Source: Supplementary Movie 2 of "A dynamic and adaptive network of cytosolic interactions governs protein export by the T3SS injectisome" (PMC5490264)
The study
The authors use live fluorescence microscopy, pull-downs and fluorescence correlation spectroscopy in the bacterium Yersinia enterocolitica to study the soluble proteins of the type III secretion system, a needle-like machine (injectisome) spanning the bacterial membranes that exports effector proteins.

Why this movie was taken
It is one of a set filming the same type of fusion protein at different exposure times (100, 40 and 15 ms). Here the bacteria express YscQ, the C-ring protein of the system, fused at its N-terminus to EGFP and made from its native place on the virulence plasmid. The single grey channel is EGFP fluorescence; brighter means more EGFP-YscQ. Exposure is 40 ms per frame, with one frame every 120 ms; the file has 16 frames, so about 2 s in all if each frame is one exposure. The field is a very small crop (30 by 43 pixels), with no scale bar or clock visible in the frames shown. The exact strain background and whether the medium was secreting or non-secreting are not stated for this movie.

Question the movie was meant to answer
How is the EGFP-YscQ fluorescence distributed in a live bacterium, and does it change from frame to frame at this exposure time?

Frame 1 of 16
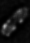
The Yersinia type III secretion system pairs an export machine anchored in the envelope with soluble proteins on its cytosolic face. The needle and membrane rings span both membranes. Beneath them, YscQ assembles with YscK, YscL and the ATPase YscN into a platform that, from other work, receives and sorts effectors for export. Earlier work also showed that YscQ exchanges between injectisomes and a cytosolic pool, with half-times of about 68 s in secreting and 134 s in non-secreting bacteria [PMC4295842], so each cell should hold docked and free molecules. The movie probes how these populations look on a subsecond scale: docked YscQ should stay in place at the membrane, whereas free YscQ or its complexes should move during or between exposures.

In this elongated bacterium, EGFP-YscQ is concentrated in several foci along the edge of both halves, as expected for C-rings docked at injectisomes. The half with the brightest focus also carries a weak neighbour beside it and a focus on the opposite flank. The far half has one isolated focus and, on its other flank, a broader patch with a similar peak brightness. The brightest focus may contain several closely clustered machines that the optics cannot separate. A weaker, uneven signal fills parts of the interior, consistent with unbound YscQ, though out-of-focus injectisomes could contribute. Signal is sparse near midcell, where the fluorescent outline narrows, perhaps at a division site, but the envelope itself is unlabelled. One frame cannot yet distinguish docked foci from transient ones.

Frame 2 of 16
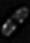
The brightest YscQ assemblies stay put over this 120 ms step, as expected for C-rings held at injectisomes. The strongest focus, its weaker neighbour and the focus on the opposite flank keep their places, as does the isolated focus across midcell. Exchange that takes about a minute would replace very little docked YscQ in this time, so the small changes in their shape and brightness need not mean subunits arriving or leaving.

The fainter EGFP-YscQ signal is less constant. Near the pole closest to the brightest focus, two weak patches give way to a more continuous band along the edge, while the cap of the opposite pole brightens slightly. Free YscQ or small complexes could probably diffuse several hundred nanometres between exposures, enough to produce this, but photon noise at 40 ms could do the same. The midcell gap now looks more complete, which modestly favours a division site, though fluctuating weak signal could also explain it.

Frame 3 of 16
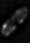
One weak EGFP-YscQ site almost disappears within 120 ms, while the best-anchored assemblies hold. The brightest focus keeps its position and strength, and the focus across midcell stays in place with a slightly altered shape, as docked C-rings should. The weaker neighbour of the brightest focus, however, loses about half its signal and fades almost to the surrounding level. Minute-scale exchange could hardly empty a C-ring this quickly, and bleaching should not spare the focus beside it. Blinking or noise at a site with few labelled copies could do it. A mobile complex is possible too, but cytosolic YscQ complexes tracked in other work diffuse at about 1 to 2 µm²/s [PMC10769875], so one would smear over several hundred nanometres in a 40 ms exposure unless it had paused there.

On the opposite flank, the focus dims and its signal spreads along the edge, perhaps because mobile YscQ had overlapped a docked assembly. A faint patch strengthens in the far half close to midcell, but nothing links it to the lost focus. It lies beyond the narrowest point, and that point itself stays dark, so a division site there remains possible.

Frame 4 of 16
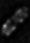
The EGFP-YscQ pattern partly reverses over this step, which favours persistent envelope sites whose apparent brightness fluctuates. A weak focus is visible again beside the brightest one, on its midcell side, where the lost neighbour had been, and the smeared signal on the opposite flank condenses back into a compact focus. A C-ring holding few labelled YscQ copies could dim and recover through photon noise, EGFP blinking or slight focus changes, although a mobile complex returning or another arriving is not excluded.

The brightest focus and the one across midcell remain in place, still consistent with docked C-rings. Near the pole of the half with the brightest focus, signal spreads inward from the edge and fills much of the previously darker interior. Mobile YscQ crossing the cytosol could do this, as could noise or signal from another focal plane. In the far half, signal on one flank gathers into a stronger elongated patch, where a patch stood at the start, while the polar cap weakens; nothing shows transfer between the two. The patch close to midcell also fades slightly, so it is not an established docked site.

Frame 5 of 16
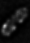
The bacterium keeps its strongest YscQ assemblies in place while the dim population redistributes again. The brightest focus, the one on the opposite flank and the one across midcell all persist, as docked C-rings should. The opposite-flank focus becomes rounder and spreads slightly inward, perhaps because free YscQ overlaps it. The brightest focus does not dim, so bleaching is a poor explanation for losses elsewhere.

The weak neighbour on its midcell side fades a second time, by about a third, without disappearing, and the far-half patch that strengthened in frame 4 spreads and weakens. Such flicker fits sites with few labelled YscQ copies, with passing complexes or noise still possible.

Near the pole, the inward signal of the last frame is lost, and a band along the edge again surrounds a darker interior. Signal that filled the interior for a single frame was not docked YscQ in a lasting place, whereas part of the dim edge signal is probably at or near the envelope, perhaps in sparse or out-of-focus injectisomes. Image processing could deepen the contrast.

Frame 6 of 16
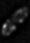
In the far half of the bacterium, dim EGFP-YscQ now lies mainly along the envelope. The diffuse patch on one flank becomes a curved band, brightest nearer the pole, and a compact spot appears on the opposite side as the polar-cap spot fades, leaving an interior about a quarter dimmer than before. YscQ at sparse or out-of-focus injectisomes, overlaid by mobile complexes, could probably give this pattern. At 120 ms spacing, the band's brighter end could be the same molecules moving or different ones becoming visible, and noise could contribute.

The brightest focus and the one across midcell hold their places, as docked C-rings should. The opposite-flank focus also stays but extends further inward, which suits mobile YscQ overlapping a docked assembly better than the C-ring itself moving.

The weak neighbour of the brightest focus is slightly clearer again in the same place, which supports a dim, persistent site. The faint signal at midcell is essentially unchanged, so this step says nothing new about a division site.

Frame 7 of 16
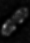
The dim EGFP-YscQ in the far half is less confined to the envelope than in the last frame. The curved band breaks up, its brighter end weakens and sits slightly nearer midcell, and faint signal spreads into the previously dark interior. The compact spot on the other side fades while the polar cap strengthens a little. Loss of a ring-like pattern within 120 ms suits mobile YscQ or small complexes passing through the cytosol, though noise in such weak signal could do much the same. One frame's ring therefore cannot be read as a row of docked injectisomes.

The three strong foci keep their places, as docked C-rings should. The two in the near half dim, the brightest by about a tenth and the opposite-flank focus by about a sixth, while the focus across midcell holds most of its brightness. The bacterium's total EGFP signal barely changes, so neither bleaching nor a focus change of the whole cell explains the drop. Noise, loss of overlapping mobile YscQ or a slight tilt of that half are possible. Signal in the midcell gap remains faint and does not show whether division is complete.

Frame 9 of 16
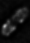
The docked YscQ assemblies stay put for another 240 ms, while the weaker EGFP-YscQ around them rearranges. The brightest focus regains most of the brightness it lost at frame 7 and the opposite-flank focus about half, so neither had begun to bleach away or disassemble. The focus across midcell dims slightly for one frame and then recovers, out of step with the other two, which favours noise or local changes over a common focus shift.

The opposite-flank focus first narrows along the edge, losing its inward extension, then regains it. A C-ring anchored at the envelope would not swell and shrink like this, so mobile YscQ probably comes and goes beside it, although noise could contribute.

The dim neighbour of the brightest focus is visible throughout and ends as a separate spot, which modestly supports a persistent site with few labelled copies.

In the far half, an edge-rich pattern returns around a darker interior, then partly fills in. Its recurrence suggests some persistent YscQ near the envelope, overlaid by a fluctuating signal. The midcell gap darkens, without showing whether division is complete.

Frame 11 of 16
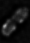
The bacterium's docked YscQ holds position for a further 240 ms, and some of its dim envelope signal now looks more persistent. The focus across midcell broadens and dims for one frame, then sharpens again in place. A C-ring could hardly empty and refill that fast, so noise, blinking or a slight focus change is more likely. The weak neighbour of the brightest focus stays but is joined to it by faint signal, so it is less separate than frame 9 suggested.

Around the near pole, EGFP-YscQ forms a nearly continuous rim in both new frames, probably from sparse or out-of-focus injectisomes. Mobile complexes partly excluded by the nucleoid could also leave the interior darker, though DNA is unlabelled.

The far half still fluctuates. Its polar cap brightens then fades while a patch appears on the adjacent flank. Mobile YscQ could do this, but no transfer is seen. The patch on the other flank persists, so it may include a dim docked site.

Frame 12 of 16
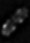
The weak EGFP-YscQ regroups within 120 ms while the docked C-rings hold position. In the far half, the patch that had appeared beside the polar cap mostly fades, leaving faint signal along that edge. Its short life suits mobile YscQ complexes passing through, or noise, better than a newly docked C-ring. The patch on the other flank persists and becomes more compact, which strengthens the case for a dim docked site there.

Faint signal now extends from the focus across midcell toward the gap. The focus itself does not weaken, so nothing suggests that its C-ring is shedding YscQ; a mobile complex nearby is possible.

At the near pole, the rim resolves into two broad patches and the interior partly fills. Frame 11's continuous rim therefore looks less like a fixed row of injectisomes, and more like a few dim sites overlaid by fluctuating YscQ. The brightest focus's weak neighbour dims slightly but stays in place.

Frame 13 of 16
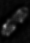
The far half's weakly fluorescent YscQ changes its arrangement again, while the sites thought to be docked C-rings persist. The faint extension from the focus across midcell toward the gap is gone after one frame, and signal now partly fills the interior beyond that focus. Such a brief extension suits passing YscQ complexes or noise, not a new docked site. The focus itself dims in place. Because it recovered from a similar dip earlier and the brightest focus holds its strength, this looks more like local fluctuation than C-ring disassembly or uniform bleaching.

The far half's persistent flank patch stays centred but spreads inward and toward midcell, so frame 12's compact shape was weak evidence for docking; its repeated position is better evidence. Polar signal returns beside a dark pocket, without a visible source.

In the near half, one polar patch fades and the other narrows, while the opposite-flank focus again gains an inward extension. The brightest focus's weak neighbour remains, supporting a dim, persistent site.

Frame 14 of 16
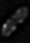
The dim EGFP-YscQ changes its pattern again, while the docked assemblies keep their sites. In the far half, the persistent flank patch loses its inward spread and draws out along the envelope, as a faint separate patch appears on the same flank nearer midcell. YscQ complexes could cover that distance in 120 ms, but no movement between the two is seen, and noise could change both. The dark pocket beside the polar cap also partly fills, so it was not a stable region of exclusion.

The focus across midcell becomes rounder but dims slightly further, so a brief local fluctuation is not yet confirmed and a slower loss, including bleaching, stays open. Its slight displacement is too small to show that an injectisome moved. Between the two halves, faint signal rises in the midcell gap, though it stays much weaker than in either half. Mobile YscQ passing a cytoplasmic connection would give this, but so would noise or blur from both sides.

In the near half, the brightest focus keeps its place with only a small loss of signal, and its weak neighbour stands out slightly more clearly in the same place, again favouring a dim docked site. The remaining polar patch lengthens along the edge, probably through overlapping mobile YscQ or noise.

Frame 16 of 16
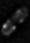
The docked YscQ assemblies end the movie at the sites where they began, while the dim EGFP-YscQ keeps changing. The focus across midcell brightens and then weakens slightly in place, so its low point at frame 14 was not continuing C-ring disassembly, although it stays dimmer than at the start. The opposite-flank focus stretches along the edge, then becomes compact and brighter. So fast a change suits passing YscQ, noise or focus better than minute-scale exchange.

Around the near pole, the separate patches merge into a band reaching the opposite-flank focus. Its recurrence suggests some YscQ lies near the envelope there, but does not resolve individual injectisomes. In the far half, the interior darkens and refills, and the persistent flank patch lengthens, then condenses, again favouring a dim docked site. The midcell gap darkens again.

Over about 2 s, the strong foci wander by only one or two hundredths of the cell width, which supports stable envelope assemblies. Around them lies a weaker signal that changes almost independently from frame to frame. Mobile YscQ complexes probably contribute, because at about 1 to 2 µm²/s [PMC10769875] they would travel much of the cell width between exposures, but noise could produce most of the same changes. The movie cannot show their composition or diffusion rate. The cell loses only about 7% of its signal, so bleaching is slight.

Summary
The Yersinia type III secretion system exports effectors through envelope-spanning injectisomes. On their cytosolic face, YscQ works with YscK, YscL and the ATPase YscN and, in earlier studies, exchanged with a cytosolic pool with half-times of about 68 s in secreting and 134 s in non-secreting cells [PMC4295842]. In this bacterium, three strong EGFP-YscQ foci kept their places at the cell edge from 0 to 1.8 s, wandering by only one or two hundredths of the cell width, as expected of C-rings docked at injectisomes. The brightest faded by at most about a tenth and the whole cell by about 7%, so bleaching was slight. The focus across midcell fluctuated and ended dimmer than it began, while the opposite-flank focus dimmed at 0.24 and 0.72 s but ended bright. Two more sites recurred in place: a dim one beside the brightest focus, which almost vanished at 0.24 s and returned, and a broader patch on the far-half flank, present throughout.

The faint signal changed between frames. Around the near pole it filled the interior at 0.36 s, formed separate patches at 0 and 1.32 s and a more continuous band at 1.2 and 1.8 s. This suits mobile YscQ or its complexes near sparse docked sites, but noise, blinking and focus changes remain alternatives.

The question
The movie answers partly. EGFP-YscQ is unevenly distributed, with stable foci along the envelope and weaker, patchy signal near the edge and inside the cell. Frames 1, 4, 7, 12 and 16 show the three strong foci in the same places. The pattern does differ between frames at 40 ms exposure. The largest local changes are the weak neighbour's fade and return in frames 2 to 4, the near-pole filling in frame 4 and a brief extension beside the focus across midcell in frame 12. Most other changes are small and nearly independent from one frame to the next. Noise would give that, and so would free complexes: at about 1 to 2 µm²/s [PMC10769875] they would blur over several hundred nanometres within an exposure and move further before the next. A single faint patch therefore should not be read as one complex caught in place. The companion 15 ms film of EGFP-YscQ fluctuates about 1.5 times more, but less light and less motion averaging would both do that, so the cause stays open.

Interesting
First, signal stays low at midcell, where the fluorescent outline narrows to about a third of its full width. The bacterium may be dividing, with few injectisomes at the new division site. In other work, actively secreting Yersinia halt division and can resume it after secretion stops [PMC6753693], so the medium, not stated here, matters. Confidence is moderate; a membrane dye, labelled FtsZ and many cells imaged through division would test it.

Second, the foci differ in brightness, and weaker sites recur in place. The brightest may hold several clustered injectisomes, and the weak ones may be partly filled or out-of-focus C-rings. The dim neighbour also fluctuates more than most places of similar brightness, as a site with few labelled copies might. Recurrence is moderately sure, its cause uncertain. Super-resolution imaging with a labelled membrane-ring protein, plus stepwise bleaching, would count machines and subunits.

Third, dim signal often lies near the edge around a darker interior. Mobile YscQ complexes may be partly excluded by the nucleoid or linger near the membrane. However, the signal just outside the cell falls below the distant background, a mark of image sharpening that would also deepen the interior. Confidence is low. DNA staining, unprocessed images and a strain unable to dock YscQ, compared with free EGFP, would distinguish these.

